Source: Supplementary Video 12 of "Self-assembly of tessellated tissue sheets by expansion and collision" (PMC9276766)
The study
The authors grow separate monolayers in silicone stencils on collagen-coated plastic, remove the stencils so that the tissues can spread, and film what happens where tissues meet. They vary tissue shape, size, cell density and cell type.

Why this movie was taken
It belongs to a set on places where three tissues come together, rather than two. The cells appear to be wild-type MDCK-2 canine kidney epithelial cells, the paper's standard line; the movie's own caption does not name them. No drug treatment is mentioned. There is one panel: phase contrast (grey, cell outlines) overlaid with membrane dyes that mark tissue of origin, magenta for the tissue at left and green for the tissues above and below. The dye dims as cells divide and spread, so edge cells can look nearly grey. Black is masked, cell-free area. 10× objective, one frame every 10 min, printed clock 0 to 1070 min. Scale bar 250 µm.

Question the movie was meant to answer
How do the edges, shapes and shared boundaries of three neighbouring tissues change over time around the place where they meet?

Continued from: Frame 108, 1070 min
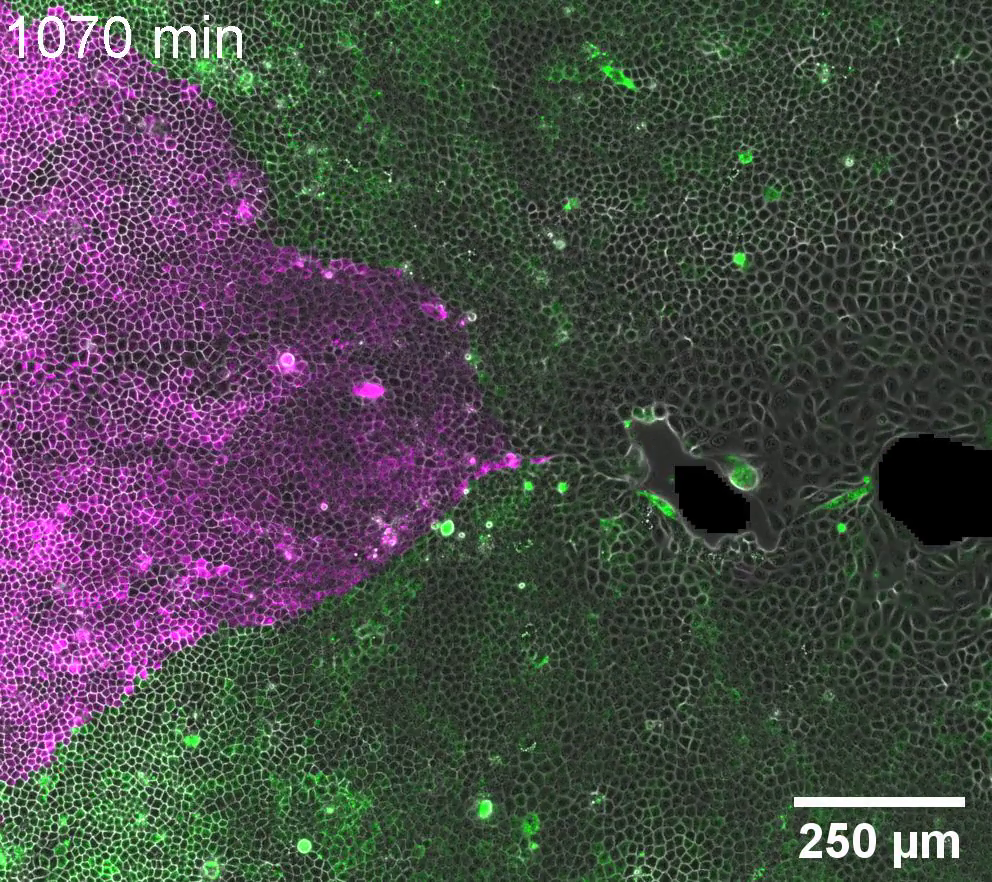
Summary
Each sheet moves as a mechanically coupled monolayer, crawling at its free margin and probably forming cadherin junctions where edges meet. From the start, the left tissue touches both neighbours, and these two corners zip together as marginal cells spread across bays and clefts. Fingers and promontories take turns leading, and the multicellular front overtakes thin strands. The left tissue's free margin, initially about 680 µm between its two contact points, shrinks to about 290 µm by 530 min and 135 µm by 670 min. The flanks then converge; they meet midway along the remaining inlet by about 760-770 min, its blind end fills by about 790-800 min, and the tri-tissue junction forms. Afterwards cells behind the closed inlet nearly stop, those in the left tissue's upper flank drift on and slow later, and its tip extends into a thread. The upper and lower sheets keep converging and bridge the gap by about 970–990 min, leaving a pocket that narrows but is still open at 1070 min. Phase contrast and dyes do not reveal forces or actin, so a purse-string contribution remains unresolved.

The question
The movie answers this partly. It shows clearly how the left tissue changes: its broad, lobed front (0, 280 min) becomes a narrow inlet (530–670 min), then a tapered point at the tri-tissue junction (810, 1070 min). Its neighbours meet ahead of it, so it necks down only briefly: at 1070 min it narrows from about 330 to 75 µm within about 90 µm and ends in a thread some 70 µm long. In the companion "escape" movie (Supplementary Video 11), the middle tissue stays at or near the open edge until about 940 min and is drawn into a neck several hundred micrometres long. The authors call the present case a minimal escape. Its boundaries lengthen toward the point and stay sharp, with no obvious mixing. Zipping and shared flow shape them more than visible displacement of one tissue by another.

The upper–lower boundary is not resolved, because those tissues share a dye. The final arrangement is also incomplete, since open space remains at 1070 min. One field without force measurements or matched density controls cannot establish cause or generality.

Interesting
1. The left tissue slows as it is enclosed. A marked cell behind its front moves about 220 µm by 810 min, then only 15-20 µm, while an upper-tissue cell still moves about 70 µm. Packing around the front cells stays near 3,900 per mm² from 670 to 1070 min, so loss of free edge fits better than local crowding. In the companion escape, tracked cells behind the front still move about 55-80 µm after 810 min, though its geometry differs. Deeper left-tissue cells slowed from about 280 min and later packed a quarter to a third more densely, so enclosure is not the whole cause. Reopening space beside the junction and mapping traction would test this.

2. Both old boundaries creep toward the neighbours. The left–lower one moves about 20-30 µm fairly evenly and throughout; the left–upper one hardly moves far from the junction but 40-50 µm nearer it, mostly before 530 min. Early packing is similar on both sides of each, so a local density step does not explain this; flow toward the sparser upper margin might. I am moderately sure of the contrast. Paired tissues of set density would test it.

3. The left tissue's tip becomes a thread between its neighbours, with a dim gap before its last dyed stretch from about 1010 min. They may drag, squeeze or pinch off an end cell; I am confident of the shape, less of the mechanism. A third dye, live actin and laser cuts would help.

